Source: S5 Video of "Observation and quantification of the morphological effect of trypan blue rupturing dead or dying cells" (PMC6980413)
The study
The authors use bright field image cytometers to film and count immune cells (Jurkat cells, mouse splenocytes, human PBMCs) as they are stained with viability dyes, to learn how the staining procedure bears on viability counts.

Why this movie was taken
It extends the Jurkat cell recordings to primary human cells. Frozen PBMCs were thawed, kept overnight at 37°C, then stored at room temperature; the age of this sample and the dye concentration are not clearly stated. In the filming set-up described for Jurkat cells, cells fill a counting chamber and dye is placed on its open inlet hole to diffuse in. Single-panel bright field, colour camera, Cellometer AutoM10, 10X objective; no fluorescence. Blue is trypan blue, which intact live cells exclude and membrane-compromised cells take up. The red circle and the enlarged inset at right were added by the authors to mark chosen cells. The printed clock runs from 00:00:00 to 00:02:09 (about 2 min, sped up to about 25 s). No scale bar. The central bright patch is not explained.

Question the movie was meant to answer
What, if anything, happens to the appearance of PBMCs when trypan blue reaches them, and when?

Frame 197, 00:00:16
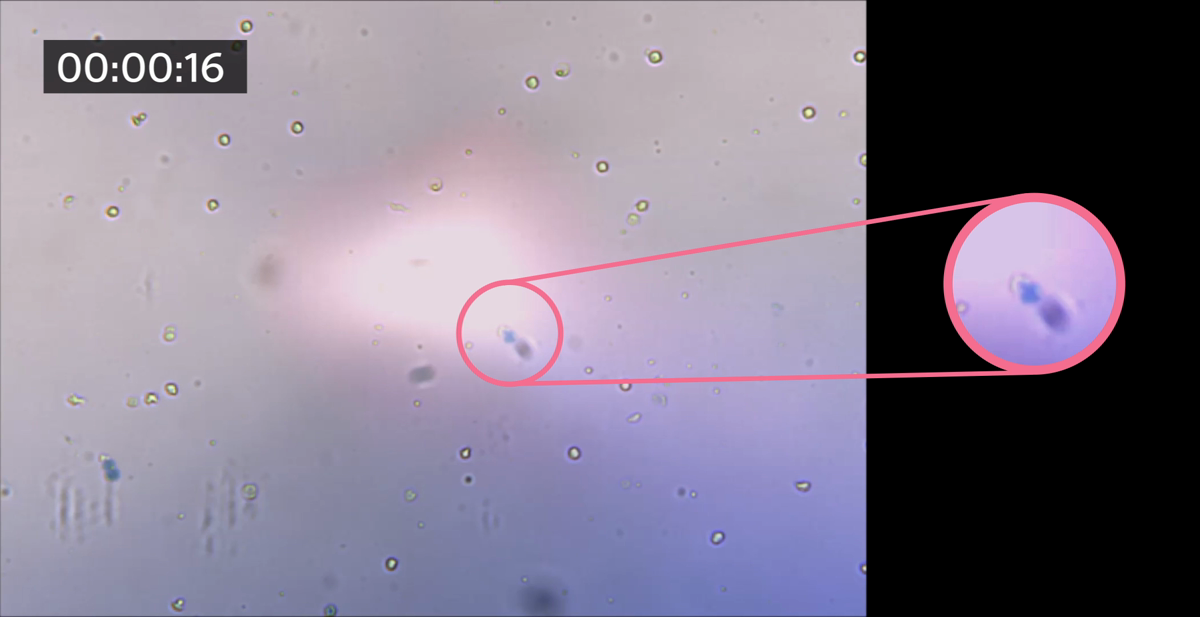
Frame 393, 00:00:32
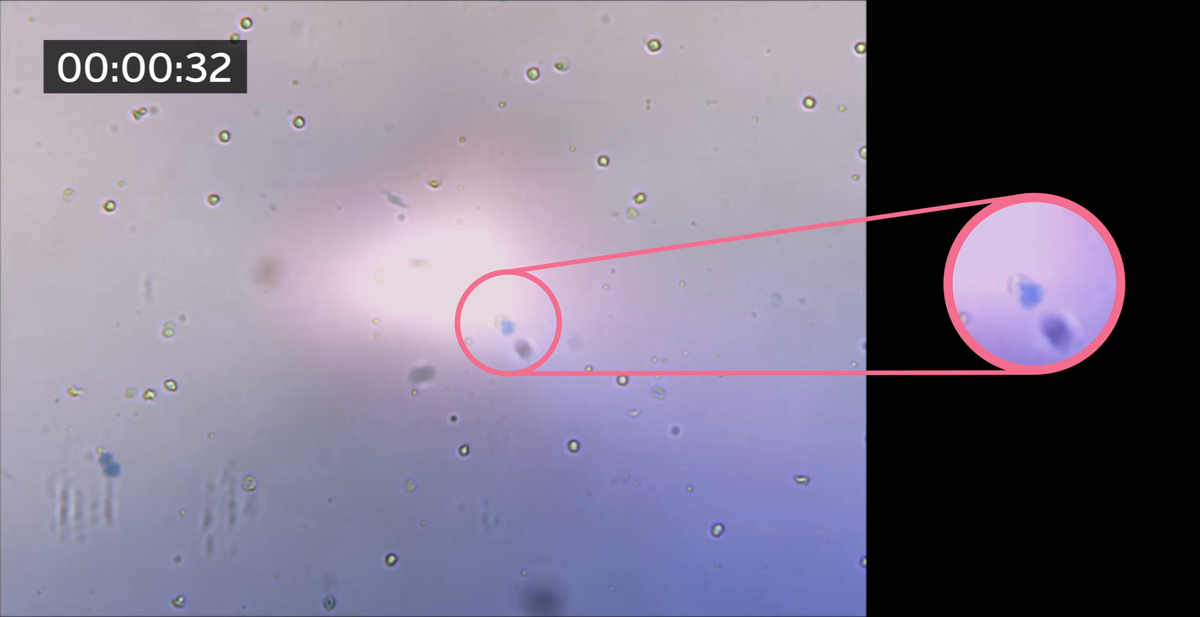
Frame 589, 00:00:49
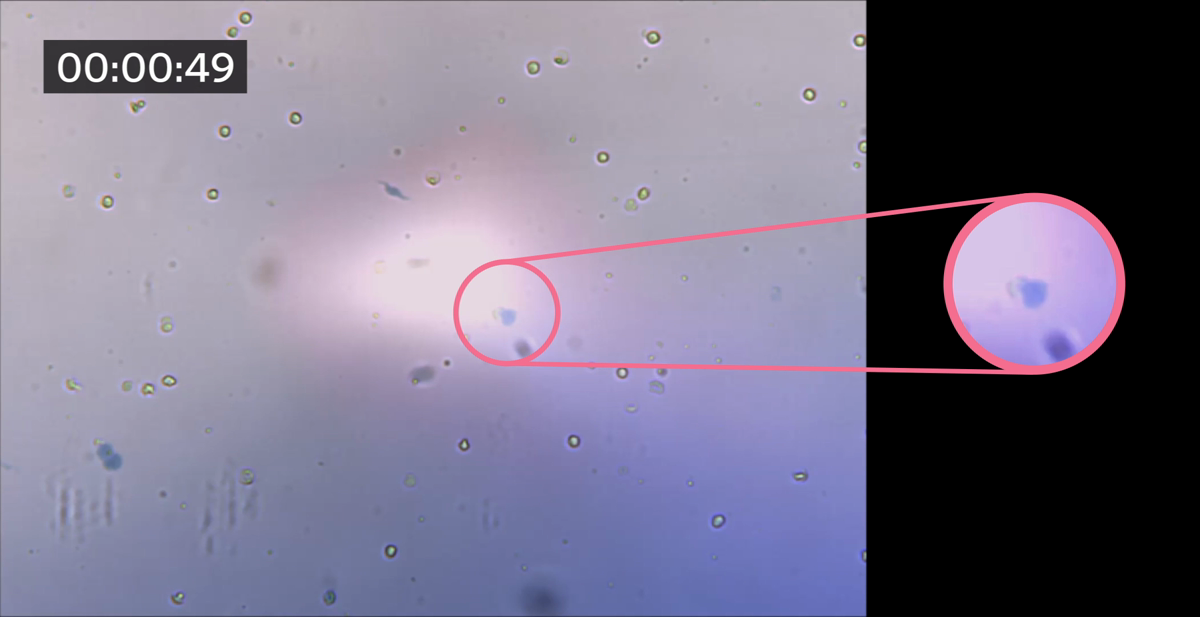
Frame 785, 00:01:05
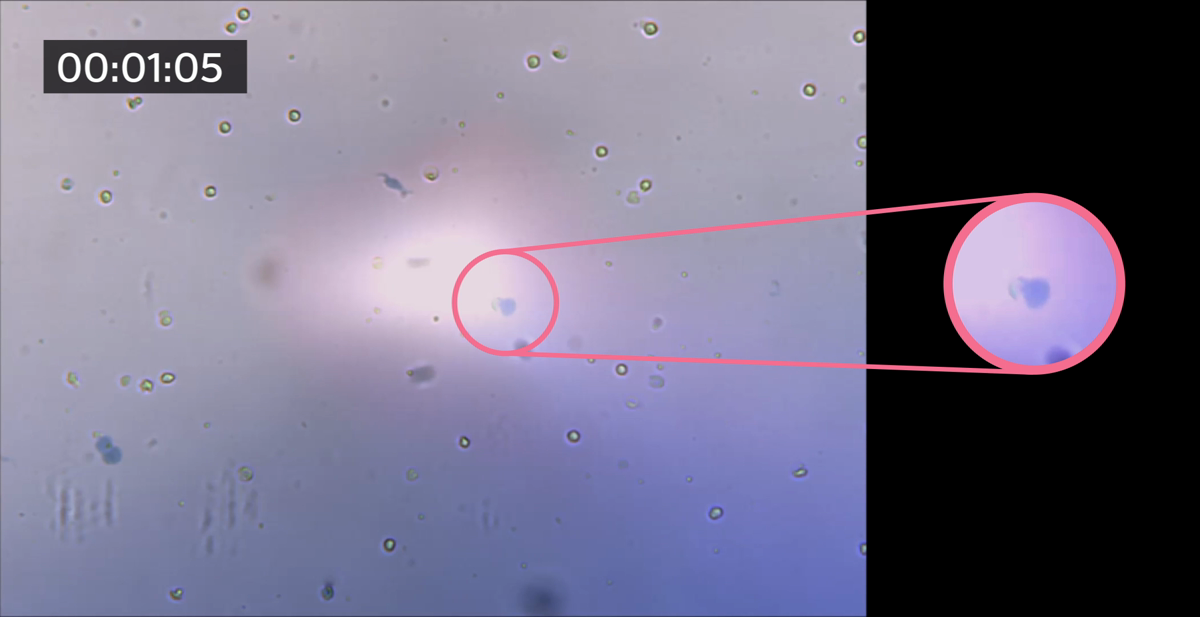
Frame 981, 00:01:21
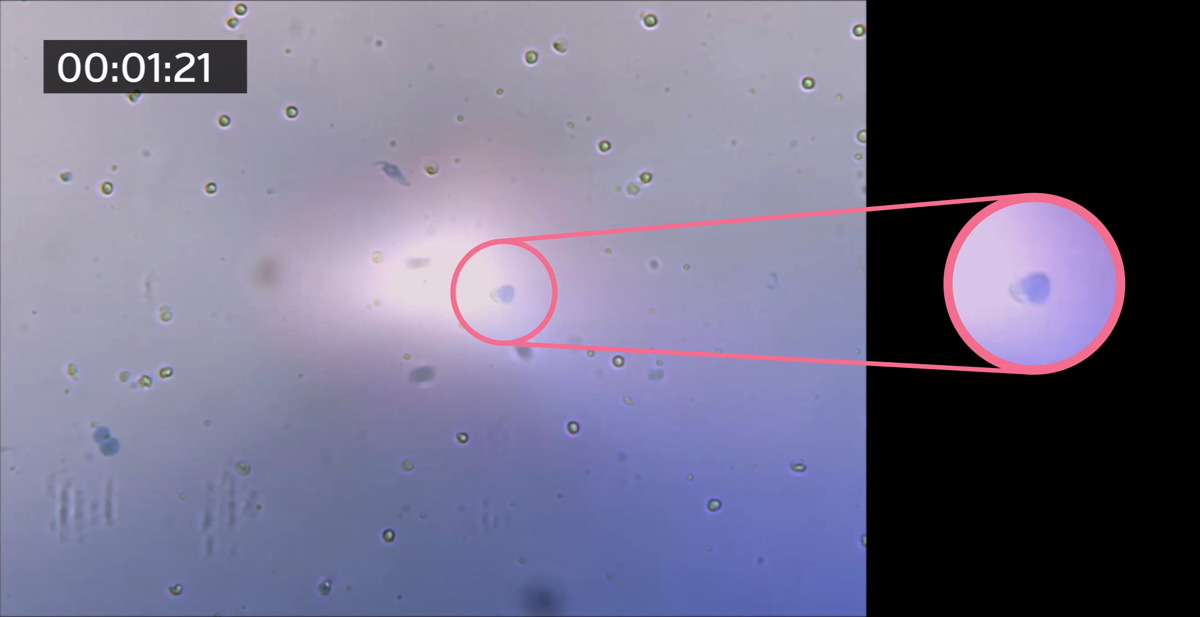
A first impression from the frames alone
Leaky PBMCs stain first, then spread into smooth, pale patches about twice their area, without bursting. Seen: the marked patch is compact and angular at 00:00:16, broader and paler by 00:00:49, and round and smooth by about 00:01:06. The lower-left pair follows the same order earlier. The notes put the final area at about twice that at 00:00:16, with nearly constant total stain above the medium. Inference: stained protein or cytoplasm swells or oozes out of a cell that cannot hold it. Such a pale, diffuse patch could be missed by a counter that needs a dark, sharp outline, so viability would read too high. The cells spread gradually and are not lost. Focus drift can widen an image and keep its summed absorbance, so it is the main rival.

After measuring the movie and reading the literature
Dye-stained dead blood cells swell gradually, without bursting
In one movie, the two stained objects examined (one leaky human blood cell and one touching pair) took up a blue viability dye and then spread over about a minute into paler patches roughly twice as large, while unstained neighbours kept their size; the paper already reports such enlargement but describes it as immediate rupture.

Trypan blue is kept out by intact cells and binds material inside leaky ones. What this movie cannot test comes first: there is no focal series, no dye-free PBMC control, no label for membrane, protein or DNA, and no counting output. Cause, material and undercounting therefore stay open.

What is seen: 2 of 2 named stained objects (three bodies) enlarge after dye arrival. The pair's half-maximum area grows from 193 to 465 px between frames 181 and 1501 while its peak absorbance falls from 0.66 to 0.39. The circled target grows from 121 to about 220 px before its outline turns ragged. 'Nearly constant total stain' needs narrowing. In the pair, about two thirds of the growth occurs while stain is still accumulating (integrated OD 124 to 172); the rest occurs on the plateau and a 10% decline. The target's red sum drifts from 55 to 46. A blue wavy body, probably debris, stains without rounding.

Defocus does poorly for the pair: fitted radii grow from about 6 to 9 px with an edge width of 1.0-1.2 px. The target was not given this test. Twenty-six neighbour tracks have a median area ratio of 1.00, though the list is rough.

In naturally dying Jurkat cells with trypan blue, 21 of 29 tracks in S2 and 6 of 9 in S3 enlarge over 30%; 8 and 3 do not. Dye totals vary from 0.49 to 3.55-fold among listed S2 tracks, and S3 cells mostly darken as they enlarge, so conserved stain is not general. Heat-killed cells show 0 of 3, only one of them followed from early staining. Propidium iodide cells show no change by eye. Swelling of leaky contents is the best reading at about 70%; trypan blue as its trigger in PBMCs is inferred, and flattening remains possible.

The finding is largely the paper's own (PMC6980413). It says dying cells expand into dim, diffuse objects that are undercounted, and S3 Fig prints this very cell. Left over is tempo: the S5 caption says 'immediately ruptured', whereas these two objects enlarge over about a minute as bounded bodies. A tear cannot be excluded; a bright cap stays at one side.

The authors propose water following dye-bound cytoplasmic protein. PI filling two diffuse Jurkat objects in Fig 3 (by eye) would also fit expanding chromatin, a guess. Filming DNA and cytosol labels together, with dye-free and matched-salt buffers, would decide it.

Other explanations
1. Focus drift (5%). For: can widen an image and keep summed absorbance; the edge test covers only the pair, not the target. Against: constant edge width, unchanged neighbours.
2. Continuing dye uptake filling a fixed volume, or a threshold effect (10%; more for S3). For: integrated OD rises until about frame 600; S3 integrated OD rises x1.8. Against: half-maximum area self-scales, OD falls as area grows, the target grows with flat integrated red OD.
3. Bursting with release of contents, as the S5 caption says (10% for these objects). For: one circled S2 Jurkat cell fades to a cloud within seconds. Against: dye stays in a bounded body here for 2 min.
4. Swelling not caused by trypan blue itself, such as dilution by the dye solution (25%, overlaps the main reading). For: dependence on medium strength in Fig 7. Against: no change by eye with propidium iodide, a different dye solution and sample.
5. Flattening on the chamber floor (10%). Projected area cannot separate it from volume swelling.

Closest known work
Nearest: PMC6980413 (source, opened). Same cells, same enlargement, same viability consequence. Left as new: only the tempo (about a minute, no step), the sharp edge in the pair, and the per-object area and absorbance numbers, from 2 objects. Its reference 13 (same group, not opened; known through the source text) reported dim, diffuse Jurkat cells and splenocytes and overestimated viability.
PMC8769294 (opened by keyword): absorbance microscopy of trypan blue per cell; says staining is dynamic and staining time may affect cell volume; no time-resolved swelling in the passages read.
Seen only as search abstracts, not opened: PMC6138659 (chromatin swelling drives NET release), PMC7744542 (small polyanions bind histones), PMC8933507 (low-salt swelling of isolated nuclei).

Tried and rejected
First target tracker jumped onto the dark mark and red ring; replaced in a check. First neighbour control mixed in overlay and timestamp; redone in a check. First multi-movie run returned nothing; rerun in a check. The target's late fall in blue-minus-red sum (52.8 at frame 601 to 31.4 at 1501) goes against constant stain if taken at face value; I discounted it because the dyed background rises, while the red sum falls only 52 to 46. S2 tracks with OD above 2 and unchanged size are mostly dark debris at the edge, so 21 of 29 is rough. S6 tracking yielded only 3 tracks, 1 of which covers early staining. A blue wavy object near (395, 215) stained late (frames 298-700) and did not round up; it is probably debris, but is a stained object not fitting the pattern.

